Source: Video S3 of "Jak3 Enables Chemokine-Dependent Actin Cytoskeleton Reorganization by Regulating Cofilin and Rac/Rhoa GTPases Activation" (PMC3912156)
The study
The authors test what the kinase Jak3 and Gαi proteins each do in the shape changes, actin reorganization and motility of lymphocytes responding to chemokines. They use Jak3-deficient mice, the Jak3 inhibitor WHI-P131, and pertussis toxin (PTX), which blocks Gαi signalling.

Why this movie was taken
It is the Gαi-inhibited condition of a set of three (control DMSO, WHI-P131, PTX). Primary peripheral lymph node lymphocytes from C57BL/6 mice, pre-treated with PTX, were plated on chamber slides, kept at 37°C and stimulated with CCL21. Single panel, greyscale transmitted light, 40× objective, inverted microscope; no fluorescent marker. The authors score cells as non-polarized, polarized (lamellipodia at a leading edge) or migratory (leading edge and uropod). Recording about 25 min; methods state one image every 3 s. The printed clock (h:mm:ss) runs from 0:00:05 to about 0:24:5x (last digit unclear). No scale bar. An overlaid arrow is visible in the last frame; the video caption does not explain it.

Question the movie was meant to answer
How do PTX-treated lymphocytes behave in shape and motility during CCL21 stimulation?

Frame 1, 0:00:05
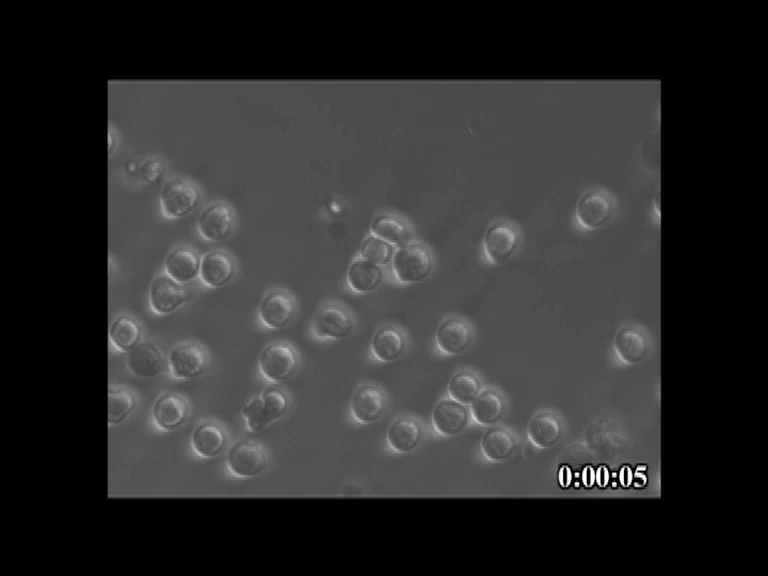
These are primary lymph node lymphocytes, mostly small resting T cells with some B cells probably among them, settled on a chamber slide. Such cells carry CCR7, the receptor for CCL21, which in the body guides them into and through lymph nodes. Work in other lymphocyte preparations shows that CCR7 normally activates Gi proteins, and the freed Gαi and Gβγ subunits drive Rac and actin polymerization into a leading lamellipodium, while RhoA and myosin II contract the rear into a uropod. Pertussis toxin ADP-ribosylates Gαi and uncouples it from the receptor, so the test is whether CCL21 can still polarize and move these cells by another route, with Jak3 as the study's candidate.

At the start, nearly all cells are non-polarized: they keep the round outline of a resting lymphocyte, held by cortical tension, with no clear lamellipodium or uropod. Some sit alone and others touch in groups of two to four, where contact flattens their borders. A few are less regular, including a lobed, rough-edged body pressed against a round cell, which could be a damaged cell or a protrusion. Roundness this early does not yet show a block, since untreated cells would probably also start round; the following minutes must decide that.

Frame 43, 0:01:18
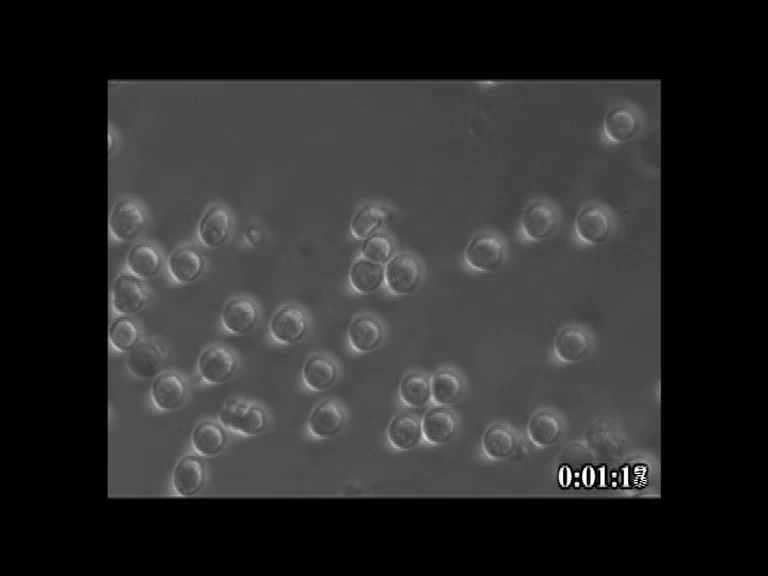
Most of these lymphocytes are being carried, not crawling. Within about 73 s free cells shift the same way, most by one to two cell diameters and the fastest slightly more, while keeping the round, non-polarized outline, with no lasting lamellipodium or uropod to drive them. Slow fluid flow is the likely cause, since loose debris drifts too. Other cells stay put, including the pair beside the granular debris, so attachment to the slide varies, through integrins or nonspecific sticking. A drifting trio meets one held cell and rearranges into a group of four, probably by collision rather than chemotaxis.

Two cells depart from roundness. One in a left-hand cluster becomes angular, perhaps from contact or a weak protrusion. A firmly held cell at upper left stretches from nearly round to oval without advancing and with no neighbour pressing on it for most of this time, so weak cortical activity is possible. The lobed body and its partner turn and travel together, which favours an attached, possibly damaged cell over a working protrusion. Assuming ordinary lymphocyte size, this drift could match true crawling speed, so displacement alone cannot show motility. The general roundness fits a Gαi block, but little over a minute is too early to be sure.

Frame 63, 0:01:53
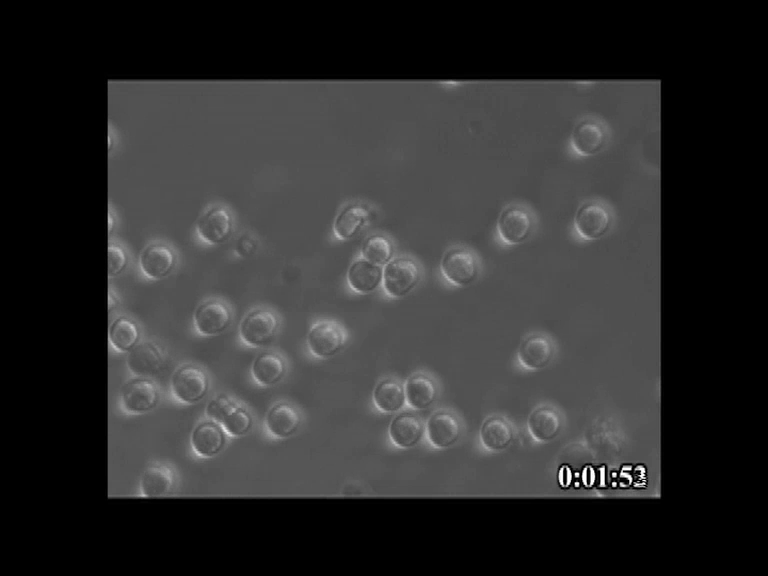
Nearly all the lymphocytes remain non-polarized and passively carried, and the case for fluid flow is now stronger. Over these 35 s, many round cells drift together by roughly half to more than one diameter, with no lasting lamellipodium or uropod. A blurred object, probably suspended above the slide, crosses much faster in broadly the same direction, as expected if flow is faster away from the surface.

Attachment decides which cells move. The lower two of the lower group of four stay put while the upper two slide past them, still touching each other, so contacts between cells can be weak enough to shear or strong enough to hold. The lobed body and its partner again pivot as a unit and come up against a held neighbour, which fits passive rotation. Most firmly held cells stay round, so adhesion alone is not triggering polarity; the held cell at upper left is the exception, shortening from its oval form but keeping a corner without advancing. Nearly two minutes in, the population is consistent with CCR7 uncoupled from Gαi, though a slow response is still possible.

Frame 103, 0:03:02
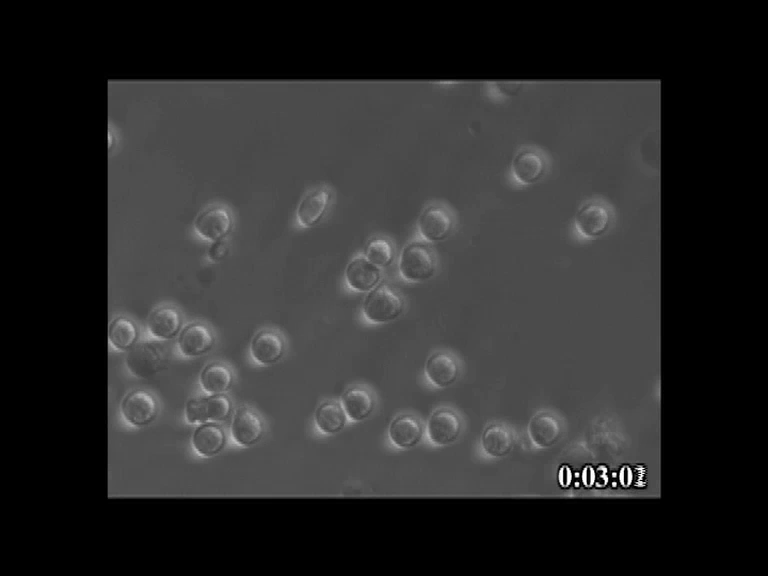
The lymphocytes are still mainly sorted by flow and adhesion, with no sustained lamellipodium-led migration. Round cells drift together, the fastest by about two and a half diameters in 69 s, while firmly attached ones stay put. The upper pair of the lower group has now broken away from the held pair but travels on still joined.

In the upper group, two cells hold their place while a larger one swings around them and ends up teardrop-shaped, its tip toward its neighbours. An adhesive tether pulled by flow would explain this better than a leading edge. The drifting cell that reaches the lobed body stops and becomes oval, probably partly from contact.

Two cells are real exceptions to roundness. One leaves the upper group, becomes spindle-shaped and takes a slightly different course from the drift; its appearance changes as it goes, so it may be a tumbling, non-spherical cell. The held cell at upper left broadens into a heart-like outline for about a minute, at first touching nothing, before a small body drifts up to it. It cannot be tumbling freely, so weak Gαi-independent cortical activity is plausible, but it does not advance. Three minutes in, the population still fits a Gαi block.

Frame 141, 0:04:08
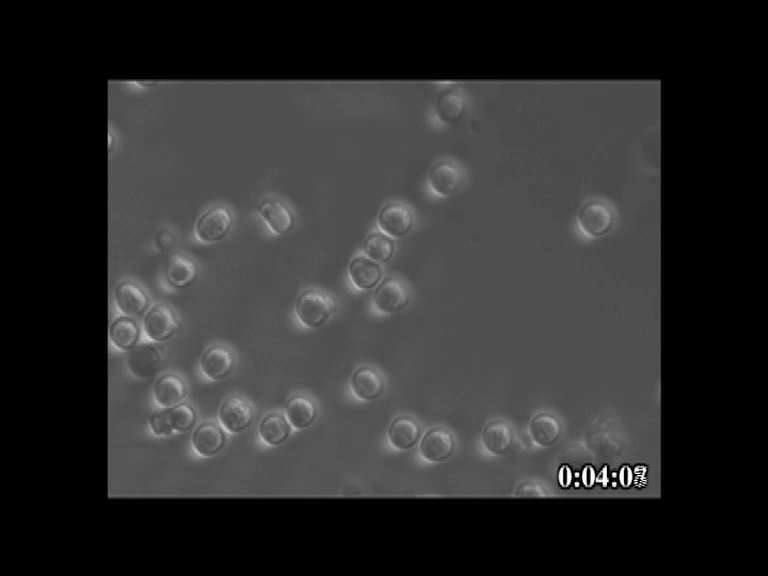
Flow and patchy adhesion still explain nearly all the movement, and a settling cell now shows the flow directly. A blurred object sweeps across the field, slows abruptly and comes into focus as a round lymphocyte near the slide, as expected for a cell sinking from faster fluid into the slow layer at the surface.

The teardrop cell smooths out while still beside the upper group, then detaches and drifts away with a new corner or bulge on its upstream side. A tether to its neighbours can therefore explain the first tip but not the later one; weak cortical activity, drag at a residual contact with the slide or an uneven cell body remains possible. Two drifting cells then lodge against the held pair, so the group swaps members by capture and release.

The spindle-shaped cell turns its long axis and looks blunter while moving with the drift. This favours tumbling over polarization, though it remains non-spherical. A small body, probably debris or a bleb, swings around the held upper-left cell and leaves.

At four minutes, no cell shows a sustained lamellipodium with a uropod, consistent with Gαi being needed for the CCL21 response.

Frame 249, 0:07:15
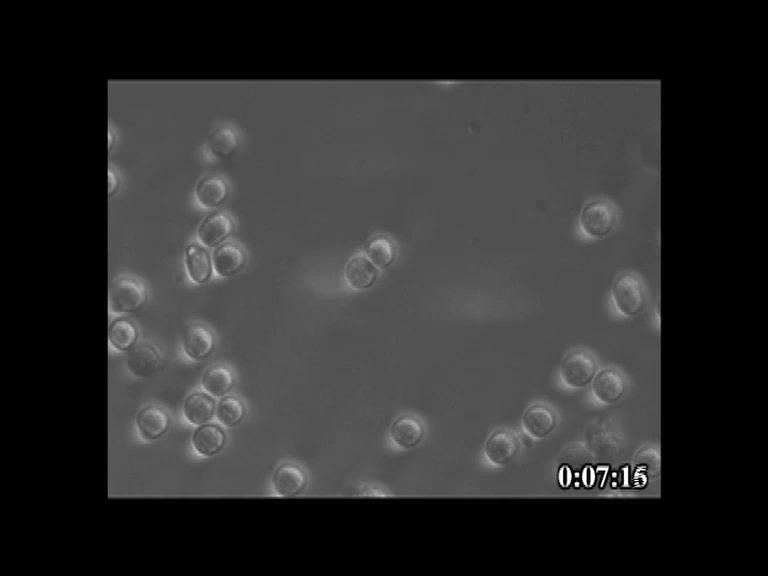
At seven minutes the lymphocytes still form and break contacts as flow carries them, and almost none polarizes. The two cells captured by the upper held pair slide around it and leave, while the pair stays. Around the held cell at lower left, arriving cells build a cluster of up to five, then one is released. One of the two held cells further along swings around its neighbour and drifts off, still round, so attachment to the slide is reversible and probably weak. The lobed body and its partner are carried out of view. The former teardrop cell keeps an upstream corner until about 0:04:45, then becomes oval and finally round by about 0:06:00 while drifting, so its asymmetry was transient.

The spindle-shaped cell is the best exception. It lodges against the held upper-left cell, bends, and becomes pear-shaped with a small knob at its narrow end. The knob then swings through more than a right angle while the cell stays beside its neighbour, which suggests passive pivoting rather than crawling. Its lasting asymmetry means tumbling alone does not explain its shape: weak Gαi-independent polarization or damage remain possible. It is not migrating, so the population still fits a Gαi block.

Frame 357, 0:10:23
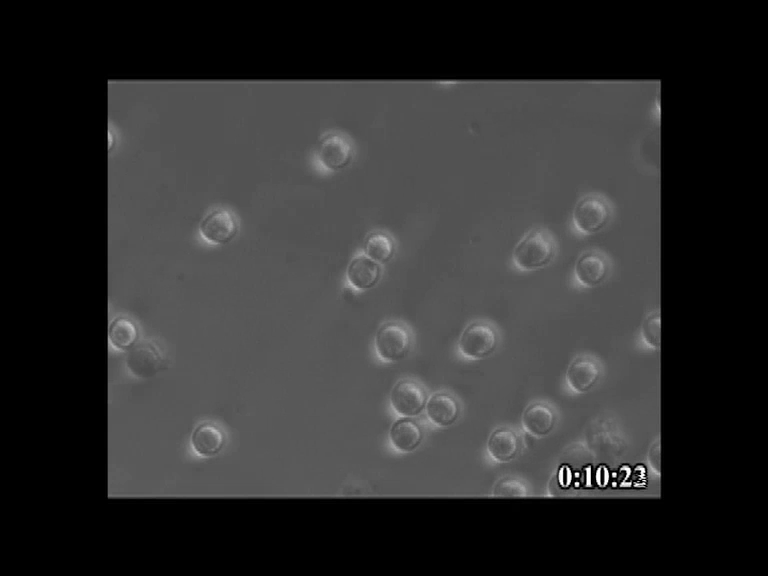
Ten minutes in, the lymphocytes still show no sustained lamellipodium and uropod, and flow still does the moving. Two separate cells cross from the right side by side at nearly the same speed, roughly one cell diameter per half minute, keeping their spacing; a shared current explains this better than crawling. A touching pair drifts into a held single cell and lodges as a trio, while the left-hand clusters break up, leaving one member of each behind. The spindle-shaped cell is carried out of view with its neighbour, so its asymmetry never became visible migration.

Two irregular cells test the block. A large arrival contacts a held round cell, becomes bean-shaped and elongated as it slides past, then detaches still oval; contact could explain that. The held cell left behind at upper left is harder to explain. With no neighbour touching it, it turns angular from about 0:08:15, then lobed, with bulges that shift over tens of seconds, and looks rounder by 0:10:23. That favours weak, Gαi-independent cortical activity, possibly via Jak3, although rocking on its attachment could add to it. Neither cell builds a stable front, so the population remains consistent with a Gαi block.

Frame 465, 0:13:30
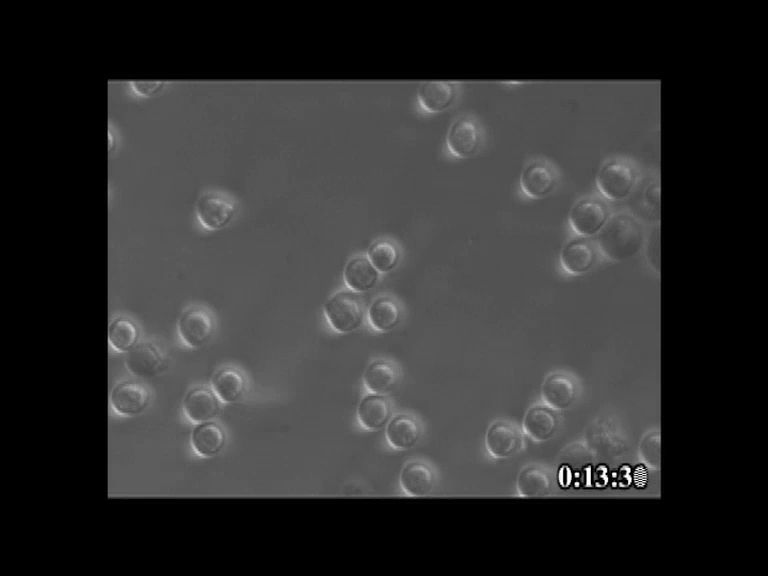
At over thirteen minutes the lymphocytes still show no sustained lamellipodium and uropod, while flow passes them between attached cells. All free cells leap forward together just before 0:10:30 while held cells stay put; this is probably a short gap in the recording rather than a burst of flow or crawling. The lower central trio loses a pair, which crosses still joined and lodges on the held cell at lower left; two newcomers then take its place on the remaining cell. Such exchange suggests weak, nonspecific stickiness rather than directed homing.

A large oval cell reaches the central held pair, rolls from its upper to its lower member, and for a time draws out a pointed corner at the contact. Within half a minute it looks rounder, as a stretched adhesive tether would allow.

The held cell at upper left is the better exception. It is already wedge-shaped before a passing cell touches it, slides around it and leaves, and it is then angular again for about a minute without advancing. Contact is therefore not needed to deform it, and the recurrence keeps weak, Gαi-independent cortical activity possible. A slow CCL21 response is now less likely, strengthening the case for a Gαi block.

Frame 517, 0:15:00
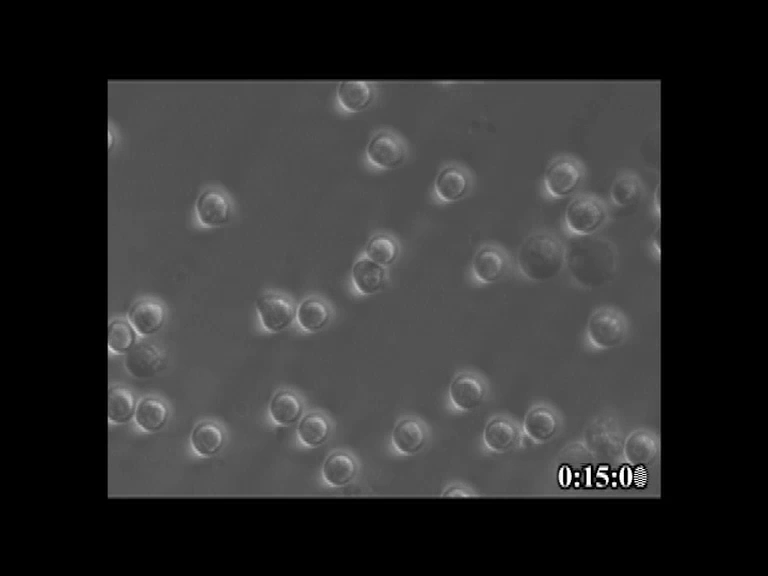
Fifteen minutes in, these lymphocytes still show no sustained lamellipodium and uropod, and passive drift accounts for nearly all their displacement. Two enlarged, low-contrast bodies, probably dead cell ghosts, drift with intact round cells at nearly the same pace, so this movement does not need a living motility machine.

Held cells act as sticky posts. One round cell rolls over two stationary neighbours and leaves, while joined pairs peel from held cells in the lower group and at lower left. These contacts break without obvious spreading, which suggests weak adhesion.

The large oval cell releases from the central held pair and travels with a small partner, keeping an angular corner on its free, forward side for about a minute. This weakens the earlier tether explanation for its shape: a fixed irregularity or weak, Gαi-independent cortical activity is possible. Since it advances no faster than nearby free round cells, the corner is not visibly driving migration. The population remains consistent with a Gαi block.

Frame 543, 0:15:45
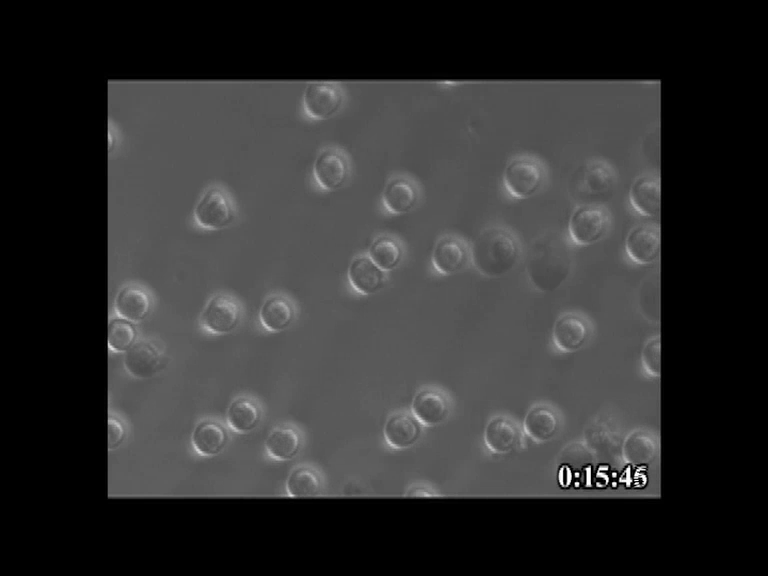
The lymphocytes still show no sustained leading edge and uropod, and flow continues to pass them between weakly attached cells. The pair that left the held cell at lower left earlier was not one unit for long: of the two cells approaching it now, one lodges against it while the other separates and drifts on. Another round cell drifts onto the lower central cell.

The large oval cell parts from its small partner by outpacing it. Its corner swings from the forward side downward and then blunts, so it was not a stable front. Two round cells farther up cover a similar distance, about one and a half diameters, so faster flow or weaker sticking explains its lead without crawling.

The held cell at upper left is now the stronger exception: after looking nearly round at fifteen minutes, it narrows, then becomes triangular with no neighbour touching it, and does not advance. This repeats its earlier untouched shape changes and favours weak Gαi-independent cortical activity, though rocking on its attachment is possible. Any such activity is not producing migration.

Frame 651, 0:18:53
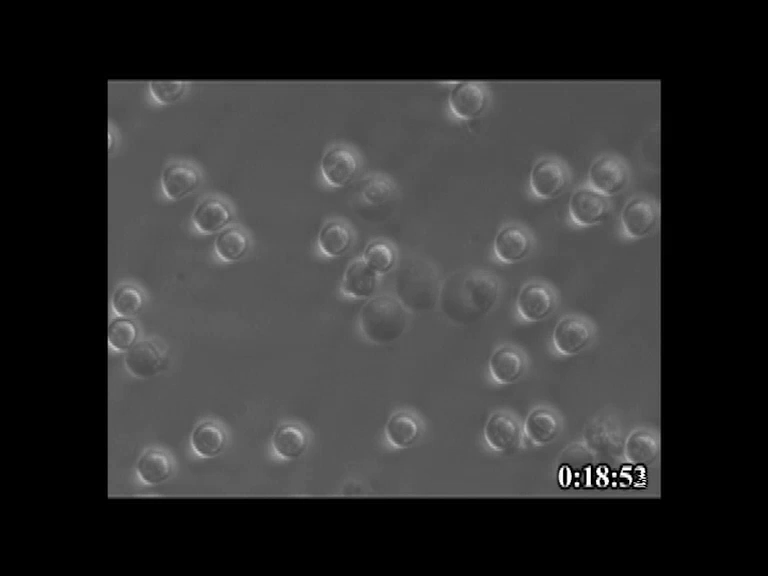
Eighteen minutes after the start, flow still carries these lymphocytes past weakly attached ones, and none builds a sustained leading edge and uropod. A ghost-like body with a dense remnant, probably a dying or dead cell, crosses six to seven cell diameters, somewhat farther than the five to six of an intact round cell ahead of it. Drift thus needs no working actin motor.

On the right, newcomers briefly form a chain with two held cells, then slide past and separate. This looks collective, but fits a queue at sticky posts better than chemotaxis. Cells likewise roll off the held lower central and lower-left cells, while the large oval cell is carried out of view.

The held angular cell at upper left looks rounder after one cell rolls over it and another docks, so its triangular shape was transient. The lower member of the central pair becomes angular as a ghost presses against it; crowding probably explains this, though weak Gαi-independent cortical activity remains possible.

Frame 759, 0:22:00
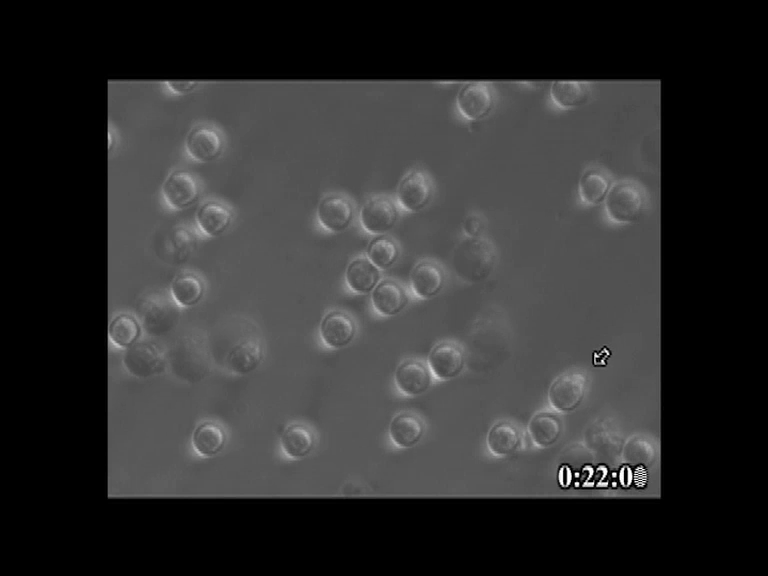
One lymphocyte now makes the best case for a polarity route that escapes the Gαi block. It arrives from the right, ovoid with a tapered end, and the authors' arrow follows it, probably marking its unusual shape. It keeps that end facing upstream for about a minute, so it is not freely tumbling. It advances by about one diameter per minute, more slowly than most free round cells, and comes to rest against a held cell at lower right. Weak Gαi-independent polarization, possibly involving Jak3, could explain this, but so could an adhesive cell dragged by flow; I see no clear lamellipodium and uropod pair.

Elsewhere, flow still sets the pace. Round cells and three ghost-like bodies alike leap forward in a single step near 0:20:53 while held cells stay put, and drift at their usual pace before and after; this is probably a gap of about half a minute in the recording, not a surge. Round cells collect on and beside the central held pair, whose lower member is round again now the ghost has left; that supports crowding as the cause of its angularity. The population remains largely non-polarized.

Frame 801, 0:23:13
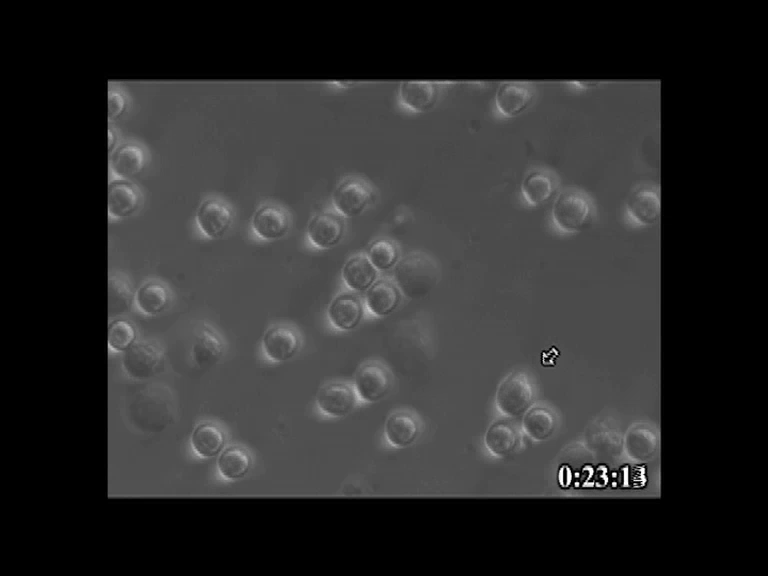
The arrow-marked lymphocyte still lacks a clear lamellipodium and uropod pair, despite being the least round of the intact cells. It did not stay at rest, as I suggested earlier: after about ten seconds it began sliding steadily over its held neighbour until it lay against both held cells there. On the way it became more pear-shaped, with its narrow end swinging from upstream to roughly side-on, then broadened again. Drag across a sticky contact could explain this, though weak Gαi-independent cortical activity, possibly via Jak3, remains possible.

The upper cell of the drifting trio also becomes teardrop-shaped for under a minute, then rounds up. It is not held in place, so a tether to a fixed cell is unlikely, but it gains no visible speed.

Two round cells shift in turn around the central held pair, while a ghost-like body drifts up beside them about as fast as several intact cells. Flow and adhesion therefore still suffice, supporting a Gαi requirement for sustained polarity and migration.

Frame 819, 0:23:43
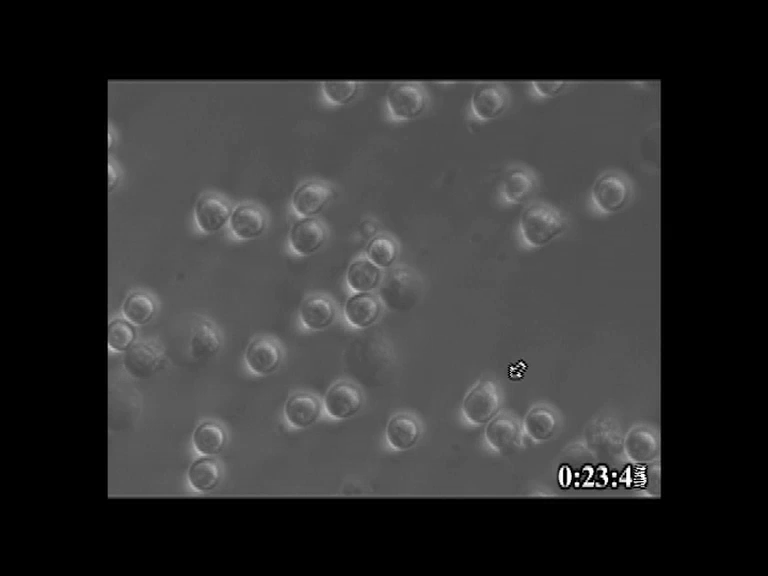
The arrow-marked lymphocyte now shows its strongest asymmetry, but still not convincing migration. It slides about one cell diameter over its held neighbours, letting go of one while still touching the other, and becomes pear-shaped with a narrow end that trails upstream. That end points away from the cell contact, which weakens my explanation of drag across its neighbours; a tether to the slide or weak Gαi-independent cortical contraction, possibly via Jak3, remains possible. The tail resembles a uropod, yet the broad front shows no clear lamellipodium, and the fastest free round cells and a ghost-like body travel about as far.

The cell above the central group also becomes teardrop-shaped as it swings over its round partner, and a large cell on the right turns angular. Such deformations are therefore not unique to the marked cell. Around the central held pair, one round cell rolls beneath the lower member while another is released. Sustained polarity remains absent, consistent with a Gαi requirement.

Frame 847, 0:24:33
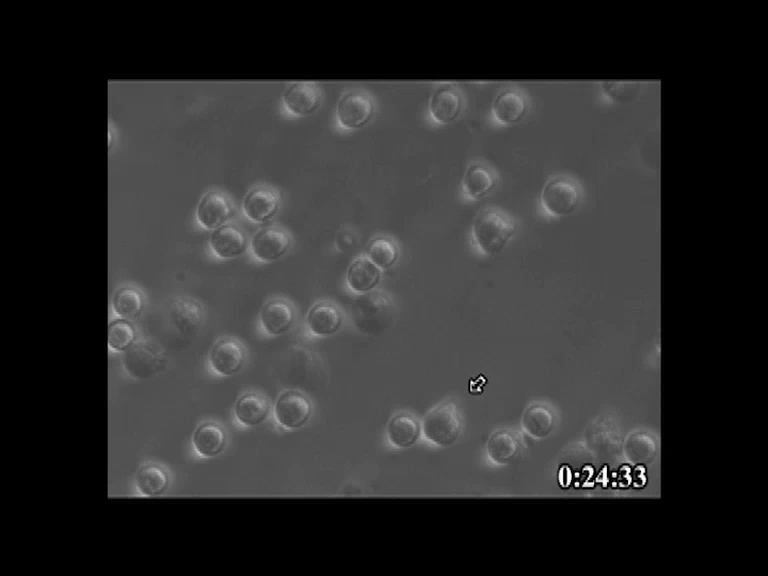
The arrow-marked lymphocyte keeps its asymmetry after losing its neighbours, so neither their drag nor a fixed tether to the slide, which I suggested earlier, explains it well. Its narrow end still points broadly upstream and travels with the body for about one and a half cell diameters before the cell meets another held round cell. Intrinsic asymmetry is more likely: weak Gαi-independent cortical activity, possibly via Jak3, or a fixed irregularity or damage. I see no clear lamellipodium, and several round cells travel about as far, as does a faint ghost-like body, so its tail is not evidence of migration.

The teardrop cell above the central group rounds up while drifting; its partner joins others beside the held cell at upper left. The large cell on the right keeps a pointed, upstream corner for most of this time while free in the flow, but only keeps pace with round neighbours, so the marked cell is not alone. Round cells peel from the central pair and the lower-left cell. After nearly 25 minutes, most cells remain non-polarized and passively carried, consistent with CCL21 needing Gαi for sustained polarity.

